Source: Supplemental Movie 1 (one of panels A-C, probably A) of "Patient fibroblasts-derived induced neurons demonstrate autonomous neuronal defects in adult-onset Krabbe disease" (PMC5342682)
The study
The authors convert skin fibroblasts from healthy people and from two Krabbe patients (KD1 and KD2, each with two different mutations in GALC, a lysosomal enzyme) directly into induced neurons by knocking down PTBP1 with a lentiviral shRNA. They compare lysosomes, mitochondria and neurites between control and patient cells.

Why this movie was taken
To look at mitochondria in live cells. Induced neurons were transfected with Mito-GFP (green, labels mitochondria) and incubated with Lysotracker-Red (lysosomes); only green is visible in the first and last frames. The supplement lists three parts: A, a healthy control; B, KD1; C, KD2. No label in the frames says which one this file is, so the genotype is unsure. Single panel, DeltaVision fluorescence microscope, one frame every 3 s for about 3 min (printed clock 0 to 2 min 59.9 s), 61 frames. Scale bar 15 µm.

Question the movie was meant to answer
What shape do the mitochondria have, how are they distributed in the cell, and how do they move over about 3 minutes?

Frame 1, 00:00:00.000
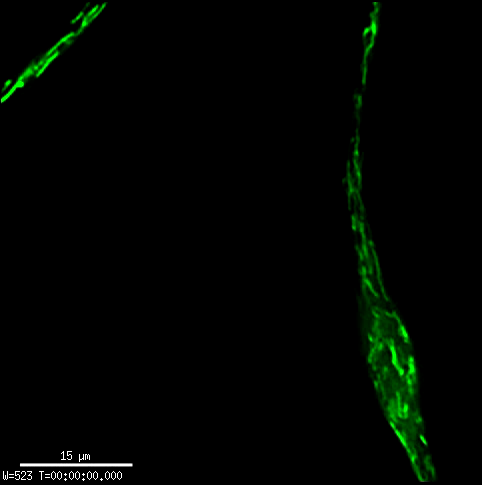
An induced neuron, converted from a skin fibroblast by PTBP1 knockdown, spreads its mitochondria through a spindle-shaped, bipolar cell body and a long, thin process at least 40 µm long. Mito-GFP marks the organelles; lysosomes are not shown in this channel. In neurons generally, kinesin and dynein haul mitochondria along microtubules to supply ATP and buffer calcium far from the soma, while fusion (mitofusins, OPA1) and fission (DRP1) set their length. Krabbe cells lack adequate GALC, so psychosine can accumulate; in GALC-deficient twitcher mouse neurons mitochondria travel more slowly (PMC10426153). The movie asks whether mitochondrial shape, placement and movement look disturbed. No label gives the genotype, though the order of the supplement's files suggests patient KD1.

At the start, the process holds mostly slender, elongated mitochondria lying along its axis, as expected if they follow parallel microtubules. They run side by side near the soma, thin to a dim, sparse stretch farther out, then become bright and looped again in the most distal part in view. A separate neurite segment, perhaps from another cell, carries similarly long, aligned tubules around one dense cluster, with short outlying mitochondria on its flank. The soma is more mixed, with curved tubules, thick short rods and small fragments, many along its margins. The haze between them may be out-of-focus mitochondria or unimported GFP, and probably overlies the nucleus. So the network is neither wholly fragmented nor collapsed around the nucleus; motility cannot be judged from one frame.

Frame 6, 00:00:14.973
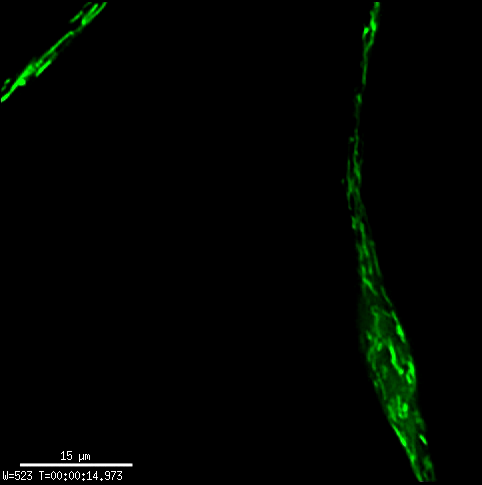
Over these 15 s the neuron mostly holds its mitochondria in place, remodelling locally rather than shipping them over distance. Most tubules in the process and in the separate neurite can be recognised again, shifted by about 1 µm or less. Motor-driven runs in other neurons often reach 0.3-1 µm/s, enough for several micrometres in this time, and none is evident here. Tethering, for example by syntaphilin in axons, or balanced opposing motors could explain the pause, but so short a window cannot show impaired transport.

The soma is livelier. The mitochondria along one margin rearrange from a broken string into a curved, hook-like form, and the cluster at the far end of the soma becomes more compact, while the thick central rod barely moves. At the base of the process, a long tubule develops a gap and its lower part lies slightly nearer the soma. That could be DRP1-driven fission, but separate tubules sliding apart or out of focus would look the same.

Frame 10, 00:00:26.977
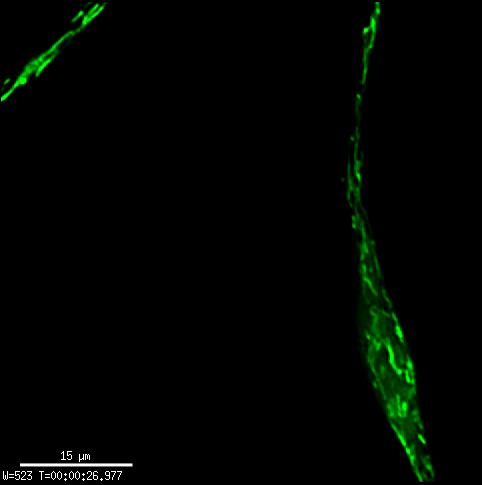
The neuron keeps most mitochondria anchored for another 12 s while individual tubules bend and shift locally in the soma. The long tubules in the process and the separate neurite stay in register, and none makes a sustained run, so the stationary state now spans nearly half a minute. That fits docking or balanced motors, but cannot distinguish them from generally low motility in this cell.

In the soma, the hook-shaped mitochondria at the margin draw into a more compact, kinked form beside the tip of the nearly stationary thick rod. They may be touching, but overlap in projection could look the same, and fusion would need evidence of shared matrix. The cluster at the far end loosens slightly into a clearer U-shape, so its earlier compaction was not lasting. At the base of the process, the tubule gap persists without clearly widening, leaving fission unproven. Small pulls from motors or the cytoskeleton probably drive these changes, with no sign of network-wide fragmentation.

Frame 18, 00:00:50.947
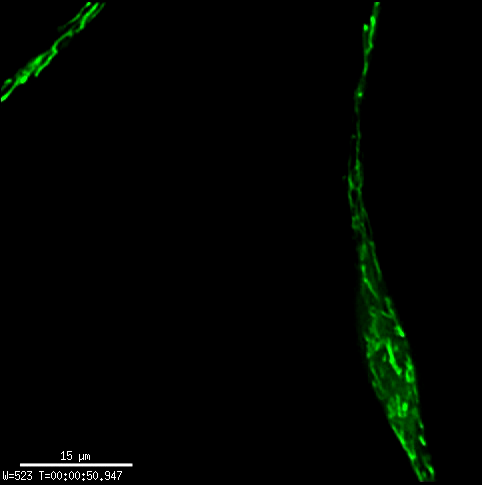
The neuron still remodels most of its mitochondria locally, but in the separate neurite one mitochondrion now sets off. The short outlier, still for the first half minute, sends its near end about 2 µm along the axis toward the dense cluster from about 0:33, at close to 0.1 µm/s, while it also appears longer. Its other end is out of view, so stretching and sliding cannot yet be told apart. In cultured cortical neurons, running mitochondria average 0.05-1 µm/s (PMC5084152), so a slow motor-driven run is plausible. Neighbouring tubules only kink and splay, which argues against a shift of the whole neurite.

At the base of the process, the piece below the tubule gap edges about 1 µm toward the soma over 24 s and its lower end meets a bright mitochondrion on the soma margin, while the tubule above moves 0.5 µm or less. The wider gap means the two parts move independently, as after fission, though two separate mitochondria would look the same.

In the soma, the thick rod straightens and a clear space opens between its tip and the hook, so their earlier apposition was probably overlap or brief contact rather than lasting fusion. Tubules remain long, with no spreading fragmentation.

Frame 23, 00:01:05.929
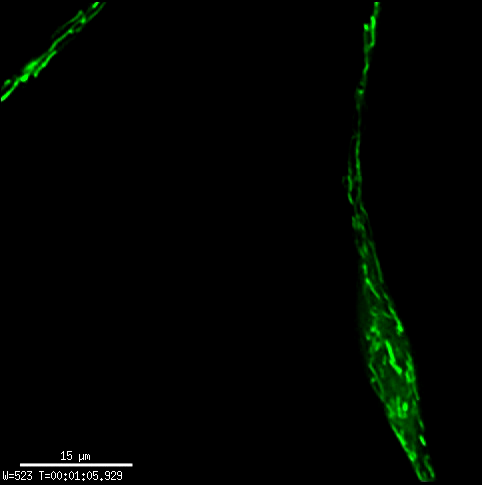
The neuron passes a minute with most mitochondria docked, but the outlier in the separate neurite is now clearly travelling. Its rear end comes into view at about 0:57 and moves about 1.5 µm in 9 s, while its front advances roughly another micrometre toward the dense cluster. Both ends move the same way at 0.1-0.15 µm/s, so an organelle about 5.5 µm long is being carried along the axis rather than only stretched, probably by motors on microtubules. Neighbours a micrometre away stay in place, so tracks are usable here and docking is selective.

Along one margin of the soma, two pieces gradually line up into a nearly continuous tubule about 5 µm long. Fusion by mitofusins and OPA1 could join them, but end-to-end overlap, or one tubule flattening into the focal plane, would look the same. On the opposite margin, two parallel tubules close into a small loop. The thick rod and the U-shaped cluster barely move.

In the process, a closed mesh of tubules opens as their cross-link is lost from view, and a small loop bulges from its side. Detachment or sliding apart could explain the opening. Tubules elsewhere keep their length, without general fragmentation.

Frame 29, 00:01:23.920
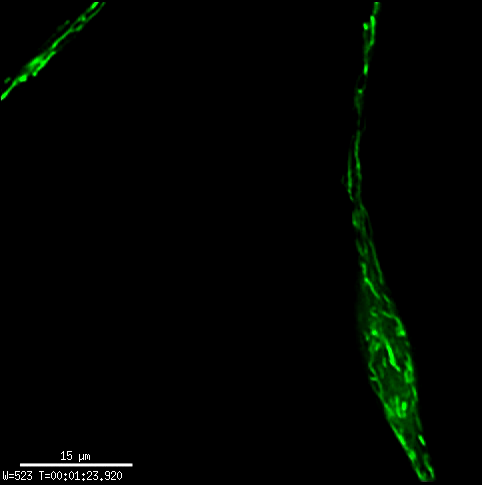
The separate neurite keeps carrying its travelling mitochondrion while most others stay docked. Over these 18 s the organelle's rear end advances another 2 µm toward the dense cluster, at about 0.12 µm/s, and its front half dims as it passes along the cluster's flank, probably leaving focus. The run has lasted for about 50 s in one direction without a reversal, which fits processive motor transport better than bending or contraction. Whether it heads toward or away from that neurite's soma is unknown.

In the soma, the two pieces that had lined up along the margin come apart: the lower one bends inward and meets a strand crossing the soma, forming an arch, while the upper piece stays separate. The earlier alignment was therefore probably overlap or brief contact rather than stable fusion, and the new arch needs the same caution. The loop on the opposite margin persists as the spot at its corner becomes a short bar, and the thick rod shifts by only about 0.5 µm.

In the process, the faint bridge across the sparse stretch is lost, so a gap like the one at the start reopens beyond a brighter end, with a faint ring and a small spot left in it. Fission, stretching of a thin tubule or drift out of focus could each explain this. Most tubules stay elongated.

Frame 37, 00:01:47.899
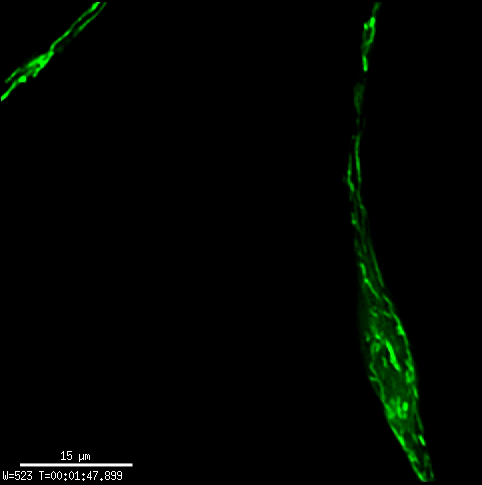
The travelling mitochondrion passes the dense cluster in the separate neurite. Its rear end moves on to the cluster's edge by about 1:35 and fades, while a front emerges on the cluster's far side at about 1:36 and advances about 1.5 µm in 9 s, until it reaches the small mitochondrion already parked there. The organelle is hidden inside the cluster, so its identity is inferred from matching direction, flank, speed and length (about 5.5 µm). If it is the same one, its front has covered about 10 µm in 72 s, at about 0.14 µm/s. Tip-to-tip contact with the parked mitochondrion could allow fusion, but overlap would look the same. Farther along, crossed strands become parallel.

Elsewhere the neuron keeps its mitochondria docked, while contacts between neighbours form and dissolve. Along the soma margin, the upper piece again lines up with the lower tubule, forming a nearly continuous strand. This repeated joining and parting suggests transient contact or overlap, though brief fusion cannot be excluded. The thick central rod barely moves.

In the process, the small spot, bright since early in the movie, disappears within about 6 s together with the faint ring, leaving haze and no sign of a passing organelle. Just beyond it, paired mitochondria again bow apart into a narrow loop.

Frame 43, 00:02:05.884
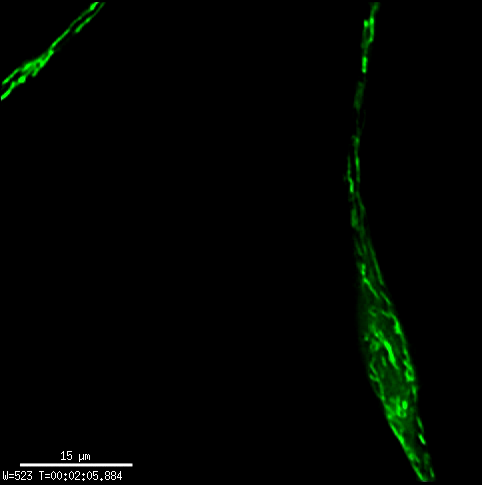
In the separate neurite, the arriving mitochondrion continues past the parked one and slows. The joined strand's far end advances at least 1.2 µm over these 18 s, at about 0.07 µm/s, and leaves the field, while its rear remains against the dense cluster. The two look continuous, as fusion would make them, but sliding alongside would look the same. The cluster behind loosens into more distinct, roughly parallel strands.

The rest of the neuron stays docked, but several long tubules in the process now look beaded or interrupted. Beyond the sparse stretch, the mitochondrion below the narrow loop forms a bright rod about 2 µm long, separated from the loop by a dim stretch. Nearer the soma, a smooth tubule becomes a row of segments with faint links. DRP1 constriction could do this, as could stretching or undulation through the focal plane; the pieces barely move apart, so fission is unproven.

In the soma, the bright spot beside the thick rod's upper end dims within a few seconds and a thinner strand takes its place, aligning with the rod into a bent, apparently longer organelle. Given how earlier alignments came apart, contact or overlap is as likely as fusion. The tubule at the base of the process thickens and kinks, probably by local pulling or folding.

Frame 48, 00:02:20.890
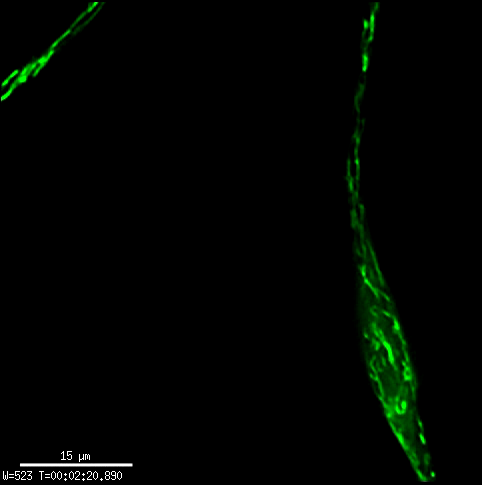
The neuron keeps its mitochondria docked, and over these 15 s links both form and break, so the beading seen earlier has not grown into general fragmentation. At the base of the process, two offset tubules slide together into a nearly continuous strand entering the soma, with a small side branch. In the far-end cluster, the bright oval that formed one arm of the U joins the curved base in the last few seconds, making a hook. Both could be fusion, but earlier alignments came apart, so contact or overlap remains possible. The thick rod and its thinner extension stay aligned.

In the sparse part of the process, haze resolves into a thin, wavy tubule partly bridging the gap. This suggests that out-of-focus mitochondria lay there, weakening fission as the explanation for that gap. The rod below the narrow loop stays about 2 µm long without travelling.

In the separate neurite, the strand that had travelled past the dense cluster now pauses. Its rear end parts from the cluster late in the interval and shifts about 0.6 µm in the direction it had been moving, leaving a free rod. Sliding clear of its neighbours explains this as well as DRP1-driven fission does, since the strand came from elsewhere.

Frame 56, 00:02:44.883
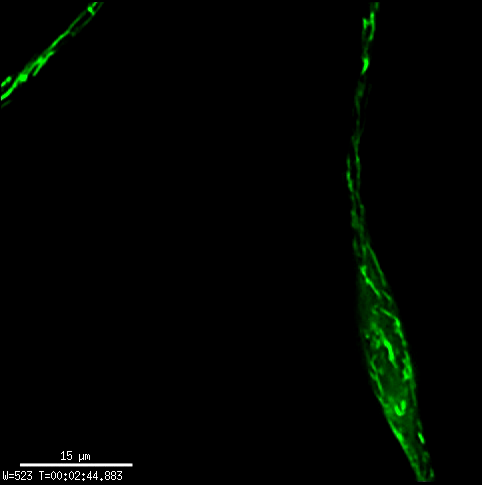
The neuron still holds most mitochondria in place, but in the separate neurite the rod that had travelled past the dense cluster moves again. After about 15 s almost at rest, its rear end advances roughly 1.3 µm in the last 9 s, at about 0.14 µm/s, in the same direction and at nearly the same speed as its earlier run. Pause and restart of motor transport is therefore the likelier reading, though contraction remains possible because its front is out of view and it looks beaded. A fainter strand appears on the neurite's other flank at about the same time, perhaps entering focus, and the dense cluster resolves into clearer parallel tubules.

In the soma, the hook narrows into a V whose arms still meet at the base; their link dims midway and then recovers. That is longer-lasting than the other soma contacts and keeps fusion open, without proving it. The thick rod stays put. In the process, the rod below the narrow loop becomes shorter and comma-shaped, while the thin bridging tubule blurs again, which fits movement through the focal plane. Network-wide fragmentation remains absent.

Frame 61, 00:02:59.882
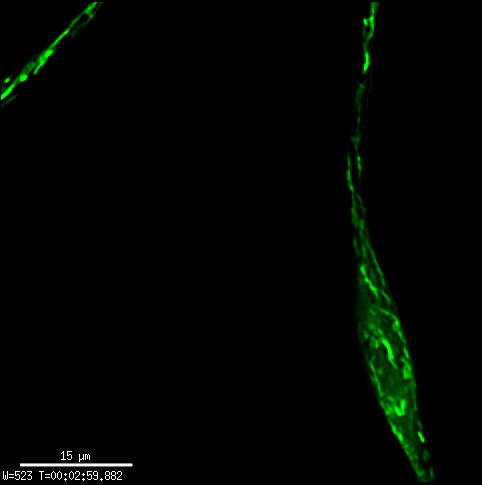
The neuron ends the three minutes with nearly all its mitochondria docked. In the separate neurite, the rod's rear end advances a further 0.9 µm over the first 6 s, leaving only a spot in view, then slips back about 0.7 µm by the end. A short reversal like this is known from opposing motors on one mitochondrion, though elastic recoil or tilting could also explain it. The fainter strand beside it lengthens by roughly 1 µm at the very end, too late to separate sliding from focus.

In the process, the comma-shaped mitochondrion below the loop lengthens again, so its shortening was probably reversible bending or tilting. Nearer the soma, a beaded tubule becomes smoother while its partner ends sooner, again weakening lasting fission as the cause of the beading. The soma's thick rod holds its place, and the two arms of the V stay joined at the base.

Overall, mitochondria stay largely elongated and spread through soma and neurites. Most move only by local remodelling, while at least one is carried over a long distance. A mostly stationary population is also normal: about half of axonal mitochondria in cultured cortical neurons are stationary (PMC5084152), so low motility alone does not mark a Krabbe defect.

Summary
The induced neuron supplies its soma and process with mostly elongated mitochondria. In neurons generally, microtubule motors, docking proteins, fusion and fission set their position and length. At 0:00, Mito-GFP shows tubules aligned along the process and a separate neurite, with curved tubules, rods and fragments in the soma. Most stay put for three minutes, with local bending, sliding and changing contacts. The clear exception is one mitochondrion about 5.5 µm long in the separate neurite. It sets off at about 0:33, passes a dense cluster, and its front emerges on the far side at 1:36, about 10 µm travelled by 1:45 at about 0.14 µm/s. It meets a parked mitochondrion at 1:48, slows, pauses from about 2:06, advances again near 2:42 and slips back slightly by 2:59. In the soma, margin tubules align at 1:06, part by 1:24 and realign by 1:48; in the far-end cluster a bright oval joins a curved tubule at 2:20 and stays joined. At the process base a piece creeps about 1 µm somaward by 0:51. A gap in the process, present at 0:00, is faintly bridged, reopens by 1:24 and is partly bridged again at 2:20; beading at 2:06 partly smooths by 2:59. General fragmentation does not appear.

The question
The movie answers this for one cell and a neighbouring neurite. Shape: mainly long tubules, with thicker rods and fragments in the soma (0:00, 2:59). Distribution: they fill the soma and extend along the process, with a sparse stretch partway out, and a dense cluster sits in the separate neurite; they do not collapse around the nucleus. Movement: mostly local, about 1 µm or less, plus one directed run (0:33-1:48). The run's passage behind the cluster is inferred from matching direction, speed and length. Fission and fusion remain unproven because overlap and focus shifts look alike, and events shorter than 3 s could be missed. The genotype is unlabelled; file order suggests KD1 and makes another cell in the supplement the probable control. That cell's mitochondria are also long and mostly stationary, and its pattern changes no faster (correlation after 60 s about 0.8, against 0.7 here). The authors report fragmentation or accumulation in patient cells; fragmentation is not obvious here, while the dense cluster might count as accumulation. One cell each cannot show a Krabbe effect.

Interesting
1. One mitochondrion travels about 10 µm while neighbours stay docked (0:33-1:48), then pauses and restarts (2:42). A motor adaptor such as Miro/TRAK may be engaged on this organelle while the others are anchored. LysoTracker recorded in the same field shows a lysosome moving nearly 4 µm the same way at about 0.09 µm/s, so tracks there probably work. Confidence is high for the visible part of the run, moderate for identity through the cluster, low for the motor. Photoactivating one mitochondrion and marking microtubule polarity would settle both.

2. Soma mitochondria repeatedly align and part (1:06-1:48), but one pair stays joined for about 40 s (2:20-2:59). They may make transient "kiss-and-run" or lasting fusions, or merely touch. Confidence is high for the changing contacts, low for fusion. Photoactivating matrix GFP in one partner would show whether contents pass to the other.

3. The thick soma rod shifts only about 1 µm over three minutes while neighbours remodel. It may be tethered, perhaps to ER or cytoskeleton, or be several bundled tubules. Confidence is high for its stability, low for its cause. Super-resolution imaging with an ER marker, plus brief nocodazole or latrunculin treatment, could separate these.

